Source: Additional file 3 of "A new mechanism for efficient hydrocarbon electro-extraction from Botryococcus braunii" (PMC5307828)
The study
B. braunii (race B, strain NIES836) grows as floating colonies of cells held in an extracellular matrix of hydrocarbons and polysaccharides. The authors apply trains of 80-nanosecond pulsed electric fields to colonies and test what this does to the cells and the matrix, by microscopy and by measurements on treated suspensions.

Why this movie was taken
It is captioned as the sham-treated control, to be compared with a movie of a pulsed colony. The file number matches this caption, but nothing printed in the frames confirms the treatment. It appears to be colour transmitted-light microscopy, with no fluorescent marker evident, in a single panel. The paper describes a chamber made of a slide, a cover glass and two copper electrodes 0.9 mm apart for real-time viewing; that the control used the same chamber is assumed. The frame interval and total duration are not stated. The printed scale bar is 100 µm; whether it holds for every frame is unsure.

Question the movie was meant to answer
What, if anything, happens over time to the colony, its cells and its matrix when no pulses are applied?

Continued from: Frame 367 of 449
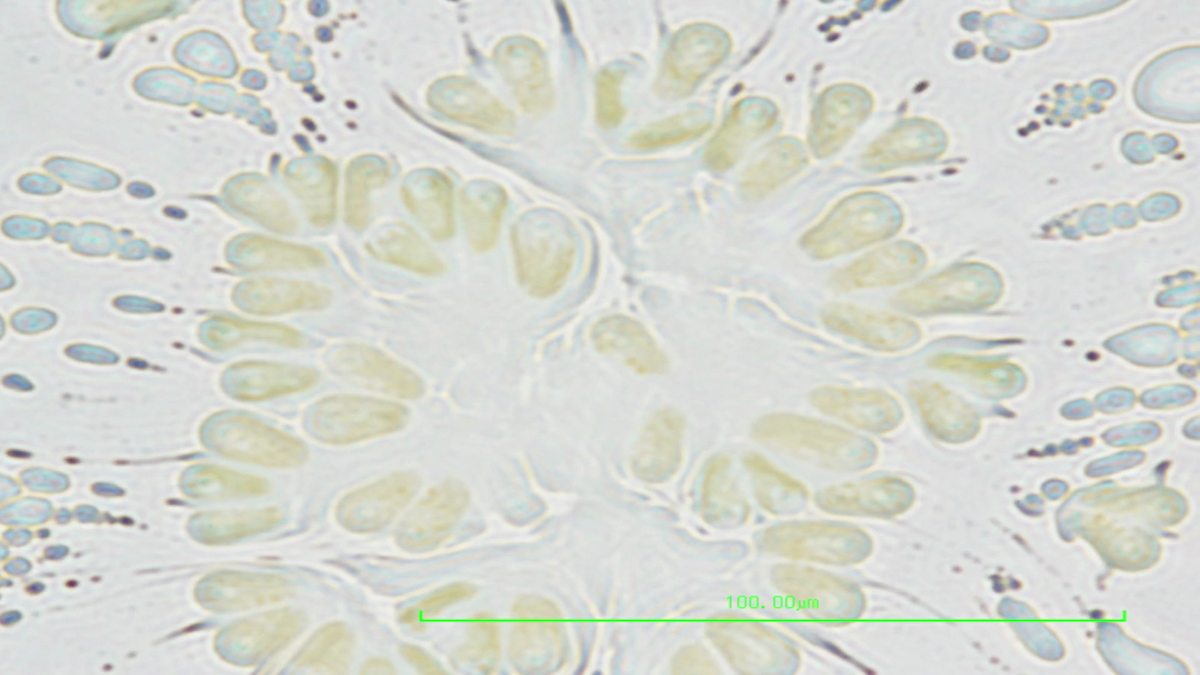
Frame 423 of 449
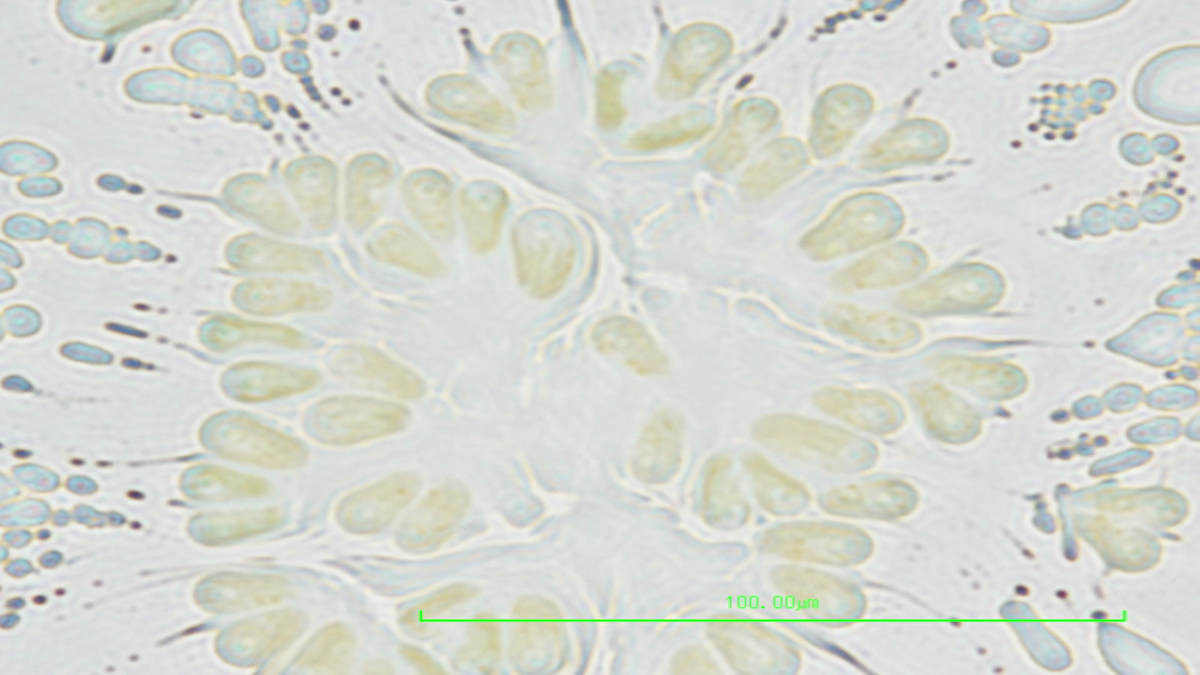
Cells continue to lose their organised pigment pattern one by one. Several cells in the upper left-hand cluster, one in the upper right lobe and the upper cell at the right-hand neck replace dense, notched pigment with an even, paler fill. The neck cell does so about midway, without clear enlargement or displacement, and its absorption drops by about a fifth, while two cells in the uppermost lobe keep their dense bands and full absorption. This staggered, cell-by-cell switching suggests each protoplast or chloroplast yields at its own threshold, probably through loss of internal membrane compartments under sustained compression. That remains a guess, and no pigment visibly escapes.

Oil still leaves in repeated small pulses: upper left-hand clefts release drops and re-form tongues, and the torn-off group extrudes more. Newer drops are mostly smaller than older ones, fitting a declining supply. One elongated left-hand drop lingers, then probably jumps nearly 20 µm outward (if the scale bar holds). A thread beside the right-hand neck lengthens, so outflow there has not ended.

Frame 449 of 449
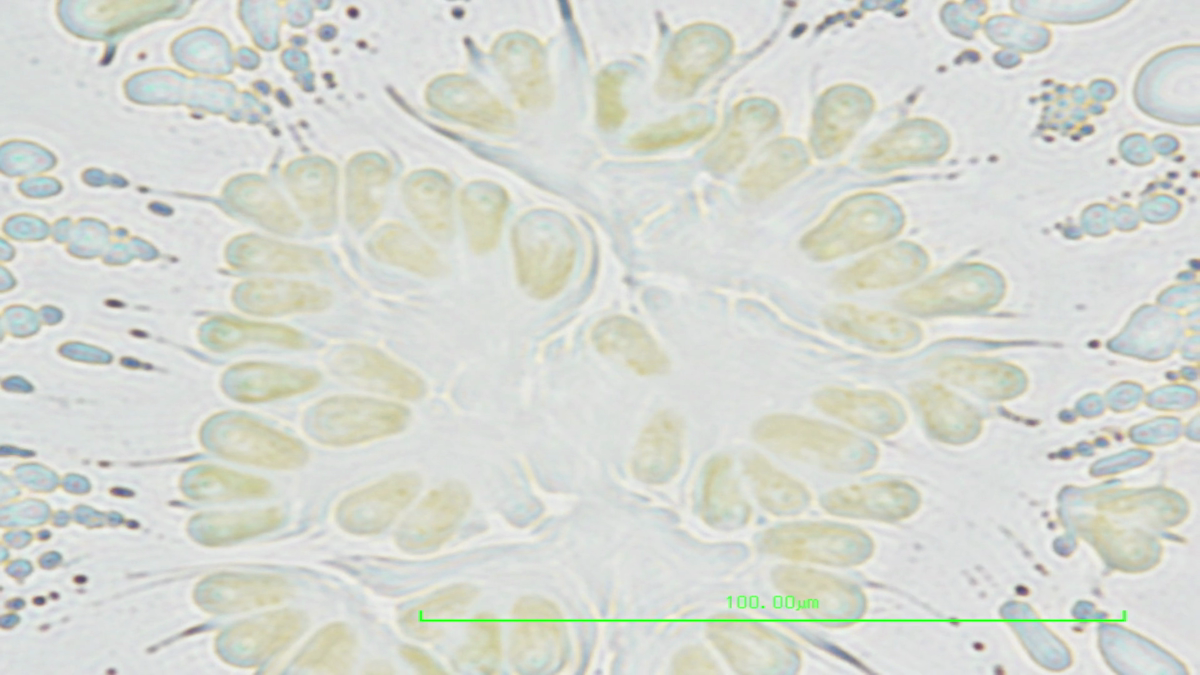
The matrix keeps releasing oil in small pulses to the end, while the colony itself stays almost still. The thread from the upper left-hand cleft sheds a bead, which joins the drop ahead; the thread then re-extends and sheds another. Oil at the torn-off group's edge detaches and rounds into drops, and a tongue at the right-hand neck breaks into small beads.

The elongated left-hand drop lingers, then probably jumps about 11 µm outward (if the scale bar holds) and rounds up against a larger drop without fusing. Sudden unpinning from the glass would explain the jump, and a surface film the delayed fusion.

One lower-lobe cell finishes losing its dense, angular pigment, and a cell in the lower right lobe loses its dense wedge early in the interval. At least eight others, including two uppermost cells and some left-hand rim cells, keep their absorption, so the pigment change remains incomplete. No pigment visibly escapes.

If the sham label is right, flattening, tearing, oil release and altered cells can all arise without pulses, probably through compression. A pulsed colony must therefore differ in timing, extent or kind.

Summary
*Botryococcus* cells export hydrocarbons into a shared matrix that binds their clusters into one colony. In frames 1-12 the colony stayed intact; its apparent travel was mostly movement of the whole field, with a turn of a few degrees, while medium flowed past it. From about frame 12 it spread slowly and nearly evenly in all directions, then faster, more than doubling its area by frame 122. Rolling would not do that; flattening between the glass surfaces would. Overlapping cells came to lie side by side and the joints stretched. At frames 109-110 a group of four or five cells tore off and shot outward. Between frames 143 and 199 the matrix expelled what is almost certainly oil: tongues emerged from clefts between rim cells and pinched into droplets, as known for colonies pressed under a cover glass [PMC3682974]. Spreading stopped near frame 184, yet the same clefts kept releasing drops to the end, generally smaller late on. Soon after frame 199, cells began losing their dense, notched pigment pattern one by one, in centre and rim alike, with a fall in light absorption; most but not all changed. No pigment visibly escaped. Compression, perhaps by an evaporating chamber, explains the sequence best, but it was not measured.

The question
The movie answers partly. It clearly shows that this colony did not stay unchanged: it spread (frames 12-184), tore (109-110), released oil (from about 150) and underwent changes inside its cells (from soon after 199). Frames 1-12 give the nearest to an undisturbed baseline. If the sham label is right, none of these events requires pulses. The companion movie, by its file number the pulsed colony, also spreads from its first frames and sheds droplets, so flattening and oil release do not separate the two. What differs is the cells: here they stay in their places around the matrix, whereas loose cells already surround the companion colony at its start and its flattened matrix holds few pigmented cells. Pulses may therefore free cells from the matrix, though that movie does not show it happening and the colonies differ in size. The labels are unconfirmed. The movie cannot separate mounting stress from spontaneous behaviour, give rates in real time, establish viability or identify the oil chemically. It shows one colony, parts of which spread beyond the field.

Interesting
1. Clefts between rim cells act as reusable oil outlets (frames 199-449). The matrix may contain connected channels that drain under pressure. I am confident of the repeated release, less so of permanent channels. Nile red imaging in three dimensions during measured compression would test this, and would confirm the oil's identity.

2. Pigment becomes even cell by cell. In clearly changing cells absorption often drops by 10-20% within a few frames, while at least eight cells, two of them uppermost, stay level to the end. Spreading the same pigment evenly should not lower absorption, so thinning, pigment loss or weaker scattering must add to it. Each chloroplast or protoplast may fail at its own threshold; light or oxygen stress could also act. I am fairly confident of the change, not of its cause. Chlorophyll fluorescence, a viability dye and varied load and light would separate these.

3. Droplets often touch without fusing (frames 255-449). Matrix polysaccharide or protein may coat them, though ordinary slow film drainage could suffice. This is a tentative guess. Staining the droplet surface, and comparing fusion with purified hydrocarbon in fresh medium, would test it.

